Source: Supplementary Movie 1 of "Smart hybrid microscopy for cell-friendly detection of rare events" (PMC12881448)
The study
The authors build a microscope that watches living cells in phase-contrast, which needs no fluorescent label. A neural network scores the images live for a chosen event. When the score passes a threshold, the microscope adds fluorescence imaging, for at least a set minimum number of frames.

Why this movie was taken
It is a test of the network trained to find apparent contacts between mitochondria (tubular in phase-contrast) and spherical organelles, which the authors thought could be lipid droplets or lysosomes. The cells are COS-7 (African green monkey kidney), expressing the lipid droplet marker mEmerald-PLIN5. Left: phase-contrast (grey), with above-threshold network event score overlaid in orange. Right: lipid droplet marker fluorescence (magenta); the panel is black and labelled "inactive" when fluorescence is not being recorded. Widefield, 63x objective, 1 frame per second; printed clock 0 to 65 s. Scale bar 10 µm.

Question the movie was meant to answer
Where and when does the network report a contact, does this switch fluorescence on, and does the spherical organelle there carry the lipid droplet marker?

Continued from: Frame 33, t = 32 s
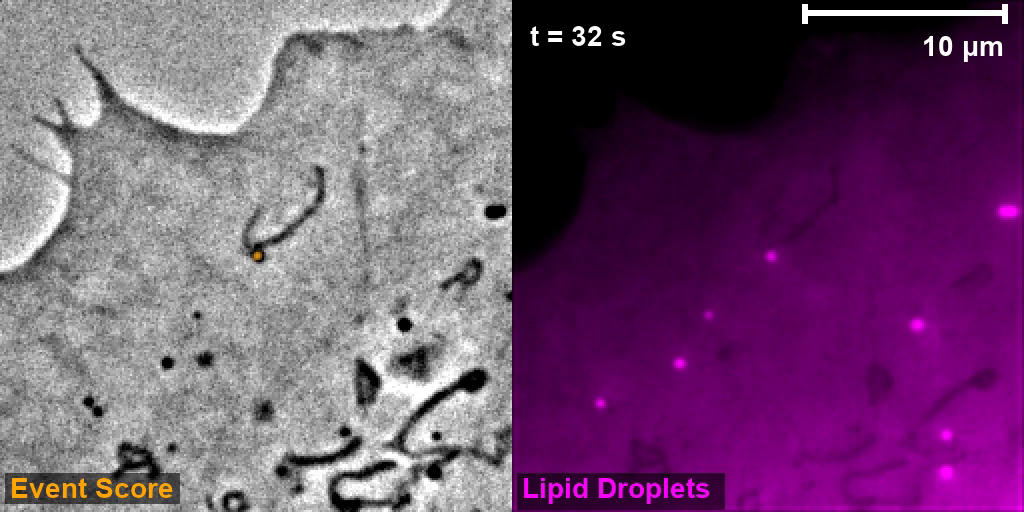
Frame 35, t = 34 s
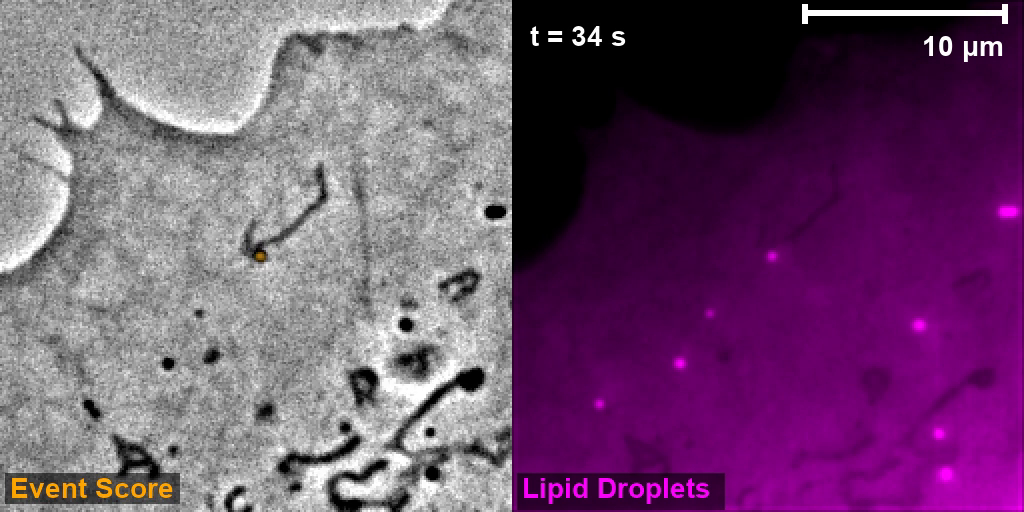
Several curled mitochondria open within these two seconds while the isolated one keeps its PLIN5-positive droplet. The looped mitochondrion in the lamella spreads into an open hairpin as its arms part, so its earlier loop was probably a curled tubule whose sides met or overlapped. The teardrop-shaped ring regains a clear centre, and a deeper ring opens into a C. Such reversible changes fit bending or tilting of flexible tubules; none requires fission.

The isolated mitochondrion folds its inner end closer to the outer arm, and its outer tip kinks again. The droplet drifts about 0.1 µm, but the fold does not follow, which weakens my 32 s argument from shared movement. They still touch, and this remains the only score, so the contact may have some slack or slide along the tubule.

Near the deeper mitochondria, a small PLIN5-positive droplet moves about 0.3 µm while its neighbour barely shifts, suggesting local transport or pushing. Elsewhere, a PLIN5-negative sphere that has been closing on a PLIN5-positive droplet now touches it: their centres are about 0.4 µm apart, against 1.6 µm at the start and 1 µm at 22 s. It may be a vesicle meeting a droplet, and the network does not score it.

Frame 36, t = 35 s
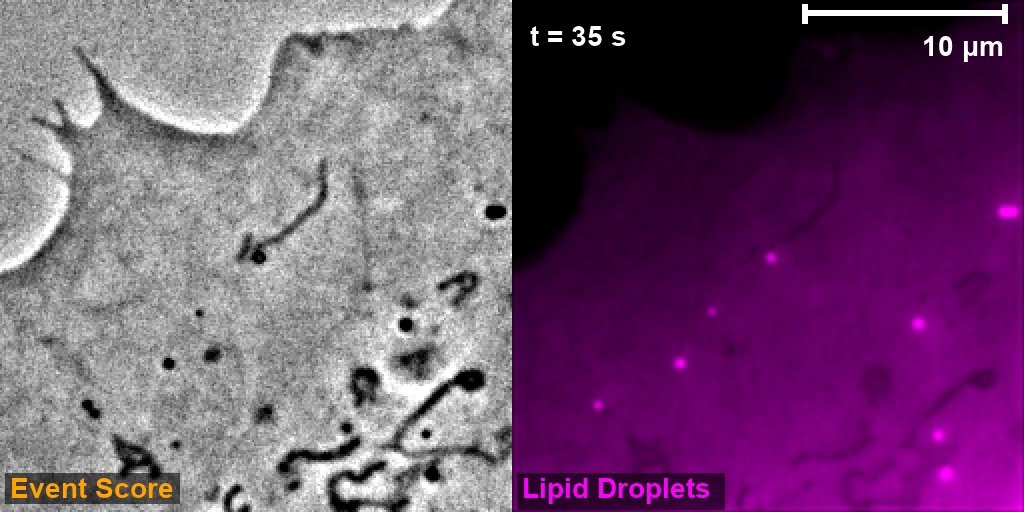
The isolated mitochondrion may be dividing at its fold. The bend that joined its two arms at 34 s is no longer visible, and the short inner arm now looks like a separate rod about 0.7 µm long, with a narrow pale gap between it and the PLIN5-positive droplet. Fission, which in other cells is driven by DRP1, could produce this, but so could a thin or tilted fold leaving focus. One frame cannot decide; the two pieces would have to move apart independently.

The droplet barely moves and still touches the end of the longer outer arm, while the rod's base shifts about 0.3 µm away. If the contact persists, it is therefore with the outer arm. The network's score nearly vanishes without clear separation, perhaps because the mitochondrion's changed shape looks less familiar to it.

The outer tip's kink relaxes again, and the lamellar hairpin opens further into a hook, supporting bending of a flexible tubule there.

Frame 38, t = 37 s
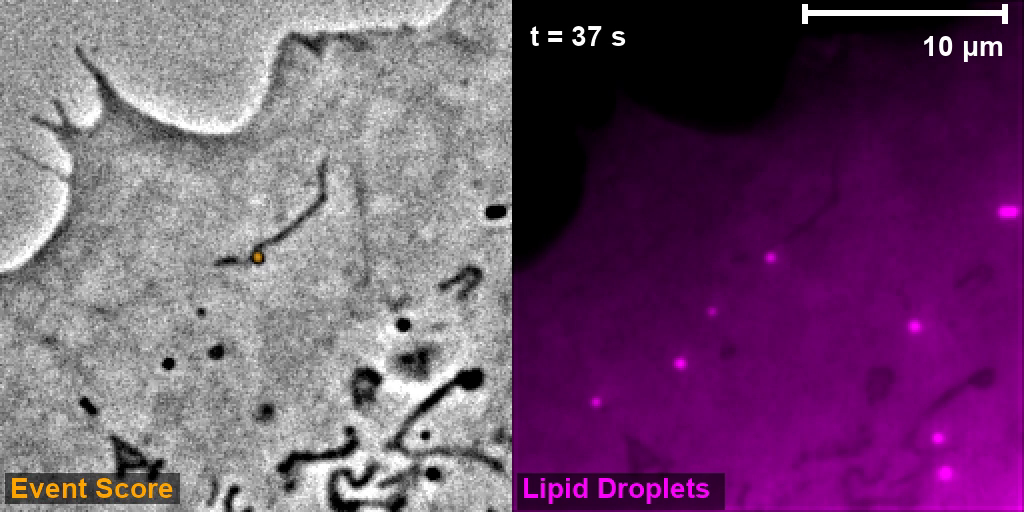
The isolated mitochondrion's inner piece swings outward, which does not settle whether it divided. It shrinks to a compact dark body beside the PLIN5-positive droplet at 36 s, probably as the rod tilts in depth, then lies flat at 37 s as a rod about 1 µm long pointing away from the droplet. Its center shifts by about 1.2 µm in two seconds. A very faint dark trace still runs from the rod to the droplet, so my 35 s suggestion of fission is weakened: a thinned or out-of-focus stretch may still join the pieces. Two separate pieces lined up at the droplet remain possible.

The droplet stays put against the outer arm and is strongly scored again from 36 s, so the score lost at 35 s reflected no lasting separation.

Two other mitochondria meet PLIN5-negative spheres. The deeper rod mitochondrion curls its leading end up against its old side sphere at 36-37 s, and a small sphere that has hovered beside the triangular mitochondrion drops about 1 µm onto its corner by 37 s. Both apparent contacts go unscored, suggesting missed events or overlaps in projection.

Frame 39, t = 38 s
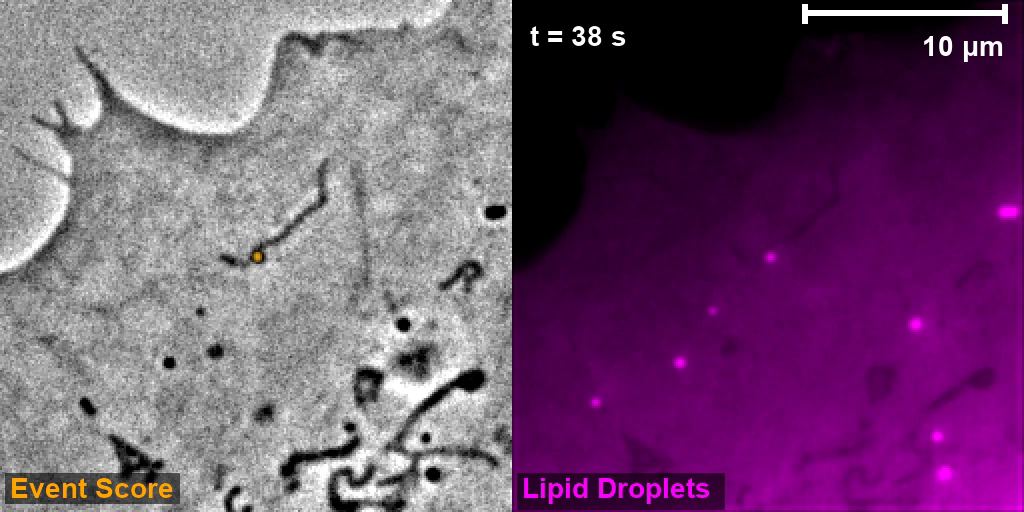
The isolated mitochondrion's inner piece now looks joined to the rest of the tubule at the PLIN5-positive droplet, so my 35 s suggestion of fission is probably wrong. The pale stretch seen at 37 s has darkened into a shallow dip running from the inner tip to the droplet, as expected if a thin or tilted segment has come back into focus. The last link is hidden under the droplet and score, so two pieces touching there cannot be fully excluded. The droplet hardly moves and keeps the only score.

The lamellar hairpin swings its short arm back against the long one, almost reclosing its loop and confirming that the opening was reversible bending.

Deeper in the cell, the rod mitochondrion's end and its PLIN5-negative side sphere are again separated by a narrow gap. Their unscored meeting was brief, or only an overlap in projection, and repeats their earlier touching and parting. The small sphere on the triangular mitochondrion's corner stays in place, still unscored.

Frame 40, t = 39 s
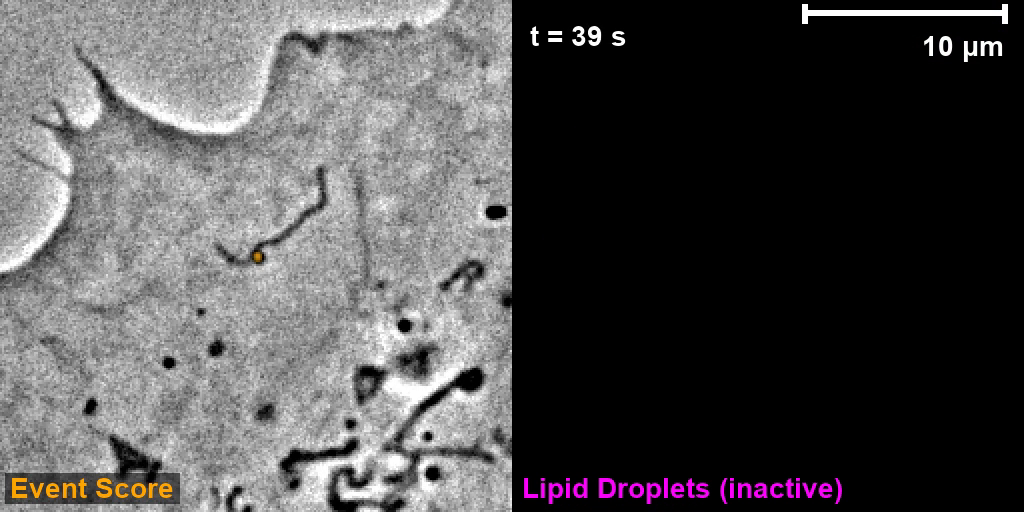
The isolated mitochondrion stays against its droplet while both free ends bend again: the inner end curls up by about 0.6-0.7 µm and the outer tip swings by about half a micrometre. A dark tubule now runs from the inner tip to the droplet, further weakening my 35 s suggestion of fission, although the droplet and score still hide the last link. The droplet hardly moves, so its apposition has lasted the full 39 s.

Fluorescence switches off after 20 frames, so the empty panel does not mean that droplets lost PLIN5. The droplet's identity now rests on its unbroken track in phase-contrast. Its score remains, and these frames do not show why recording stopped, though the even length suggests a fixed minimum period ending.

An elongated dense body near the deeper mitochondria, with PLIN5 only toward one end at 38 s, reorients within this second. It may be a droplet touching a PLIN5-negative vesicle.

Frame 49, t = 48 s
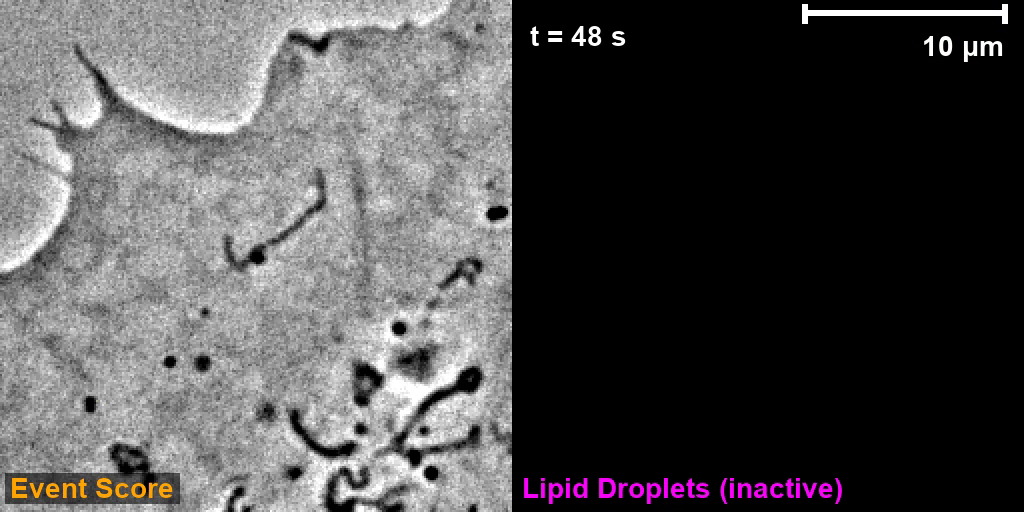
The isolated mitochondrion keeps its droplet through all 48 s while its free inner end swings down until nearly flat by 42-44 s, then back up into a steep hook by 48 s. The droplet barely moves, so the pivot persists. The score lasts to 42 s and is gone from 43 s without visible separation. Fluorescence stays off even while that score is strong, so a displayed score alone does not restart recording; it comes close to its 17 s level at 40 s but does not exceed it, so switching may need a higher score than display does.

The deeper rod mitochondrion bends most: from 44 to 46 s its outer end curls up into a smooth arc, leaving the sphere beside it behind. A small dark body appears near the rising tip and merges with it, either a second sphere or the tip itself coming into focus.

Another small sphere apparently travels about 1 µm from 44 to 45 s, probably motor-driven, then halts against the teardrop-shaped ring. This apparent contact goes unscored, suggesting a missed event or projection overlap. With fluorescence off, the newcomer's PLIN5 status is unknown.

At the cell margin, a short stretch of edge dents inward and grows markedly denser, probably a small fold or ruffle.

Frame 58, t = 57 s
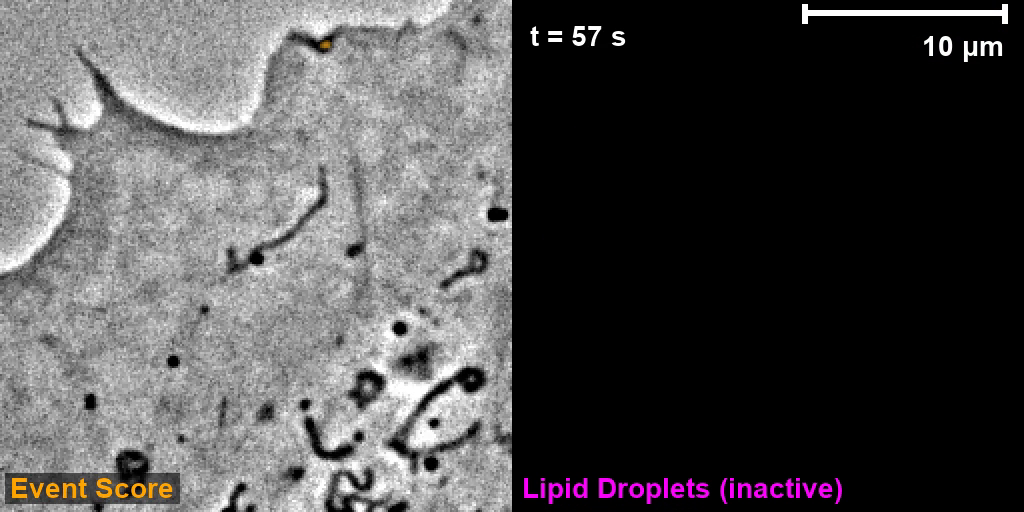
A dense organelle leaves its resting place after 50 s and crosses about 9 µm of lamella by 57 s, almost straight and at about 1.3 µm/s on average, with slower and faster seconds, up to the faint filament. Followed back without a break, it is the PLIN5-negative sphere that cast a shadow in cytosolic PLIN5 and that the network scored repeatedly up to 27 s. It wandered by up to about a micrometre after its jump at 31 s, while the PLIN5-positive droplet next to it stayed put. Such a sustained run points to motors on a microtubule and fits a lysosome, which travels this way in both directions in other cells (PMC9452499), without proving it. Its elongated shape along the path may be motion blur or stretching. It passes near the isolated mitochondrion without stopping.

The isolated mitochondrion's droplet stays put for all 57 s while the inner end folds into a shorter hook. The score there returns at 50 s, peaks at 53 s, and is gone by 55 s without separation. Fluorescence does not restart, and even this peak is weaker than the one at 17 s. Scores at 53-54 and 57 s instead mark the dense fold on the cell margin, probably a false positive.

The body at the curved rod's outer tip now separates slightly, so the second-sphere reading from 48 s is favoured.

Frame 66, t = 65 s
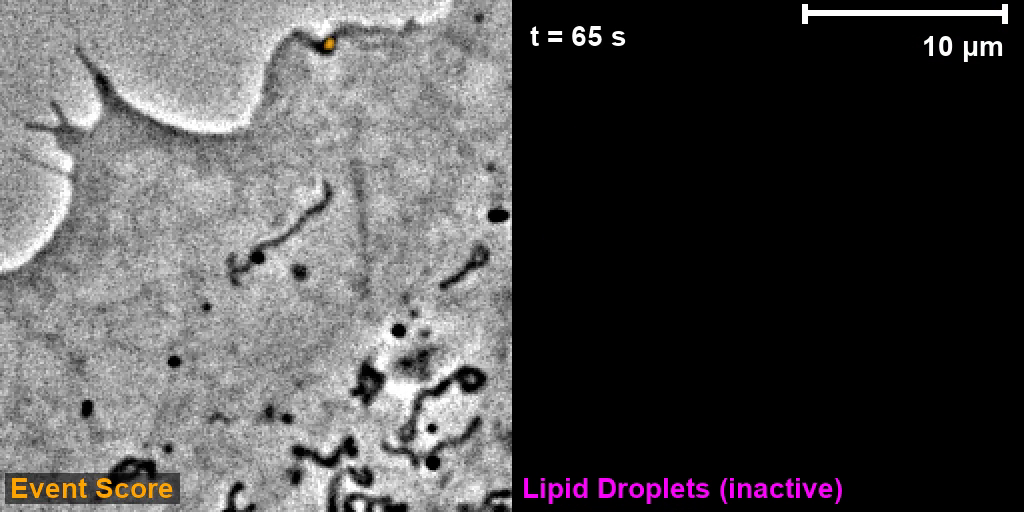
The PLIN5-negative organelle that crossed the lamella lingers beside the faint filament until 58 s, then moves about 3 µm toward the isolated mitochondrion by 65 s, at roughly 0.4 µm/s. This slower, redirected motion fits a motor or track switch. It stays elongated while nearly stationary, then rounds up, so motion blur alone does not explain its earlier shape. At the last frame it is still moving, about 2 µm short of the scored droplet, and has made no contact.

The isolated mitochondrion keeps its droplet for the full 65 s: the inner end flattens by 64 s and hooks again at 65 s, while the droplet stays put. Its score appears only weakly, at 62-63 s. The network also scores the approaching organelle at 62 s and the joined droplet-vesicle pair at 64 s, both without a visible mitochondrion and probably false.

The margin fold is scored persistently from 59 s and matches the contact's 17 s level only from 63 s, so the movie ends too soon to show whether it would have switched fluorescence on.

Deeper in the cell, the curved rod bends into a zigzag as its side sphere moves away. The V-shaped mitochondrion becomes wavy and its vertex opens, so its arms may be two overlapping tubules. Fluorescence never restarts.

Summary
In the thin edge of this COS-7 cell, mitochondria flex continually among dense spheres of at least two kinds. One isolated mitochondrion keeps touching a small sphere for all 65 s. Both its free ends bend, curl and refold within seconds, while the sphere hardly moves, so the contact site behaves like a pivot. An attachment would explain this, but so would a droplet held nearby by cytoskeleton: the nearest PLIN5-positive droplet with no visible mitochondrion is even stiller. From 19 to 38 s fluorescence shows mEmerald-PLIN5 on the scored sphere, making it very likely a lipid droplet, while similar spheres lack PLIN5. Apparent fission at 35 s and rod-ring fusion at 21 s were not sustained: the tubule looked joined again by 38-39 s and the rod slid away by 24 s. One PLIN5-negative sphere, followed without a break from the start, crossed about 9 µm between 50 and 57 s, probably by motors. No frame shows fatty-acid transfer.

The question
Largely answered, with the trigger inferred. The network marks the isolated mitochondrion's contact at 0-17, 22-23, 25-34, 36-42, 50-54 and 62-63 s, though the organelles never visibly separate. Fluorescence runs from 19 to 38 s, and frames such as 22, 29 and 37 s clearly show PLIN5 on the scored sphere. This contact is the likely trigger: its score peaks at 17 s, two frames before the switch, and in four other contact recordings of the study fluorescence starts 1-3 frames after the central contact's peak. A switching level above the display cutoff would explain why weaker scores at 0-16 s gave no fluorescence and later scores at this contact did not restart it; the frames do not state that level. Other scores fell on PLIN5-negative spheres without visible mitochondrial partners (22 s) and on a dense fold of the cell margin (65 s), probably false positives, while a PLIN5-negative sphere touching the triangular mitochondrion from 37 to at least 46 s went unscored.

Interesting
First, a PLIN5-negative sphere starts about 1.6 µm from a PLIN5-positive droplet, lies 1 µm away at 22 s and touches it by about 34 s; the two then form one elongated body that reorients as a unit and is still elongated at 65 s. This could be lysosome-droplet docking. Confidence is high for the approach, low for identity; LysoTracker with longer two-colour imaging would test it.

Second, PLIN5-positive droplets mostly stay put, while some PLIN5-negative spheres travel. The clearest pair are neighbours: the sphere that ran 9 µm had rested within about 2 µm of a droplet that moved only about 0.02 µm per second. Droplets may be anchored, or the other vesicles may engage motors more. Confidence is moderate, from few organelles; tracking many, with and without nocodazole, would test it.

Third, the isolated mitochondrion pivots at its droplet, suggesting a flexible tether. Confidence is low, because shared movement at 32 s was not repeated at 34 s and an unpaired droplet is just as still. Comparing paired motion with full-length PLIN5 and PLIN5 lacking its C-terminal mitochondria-binding region (used in PMC13031124), or pulling the droplet with optical tweezers, would test attachment.

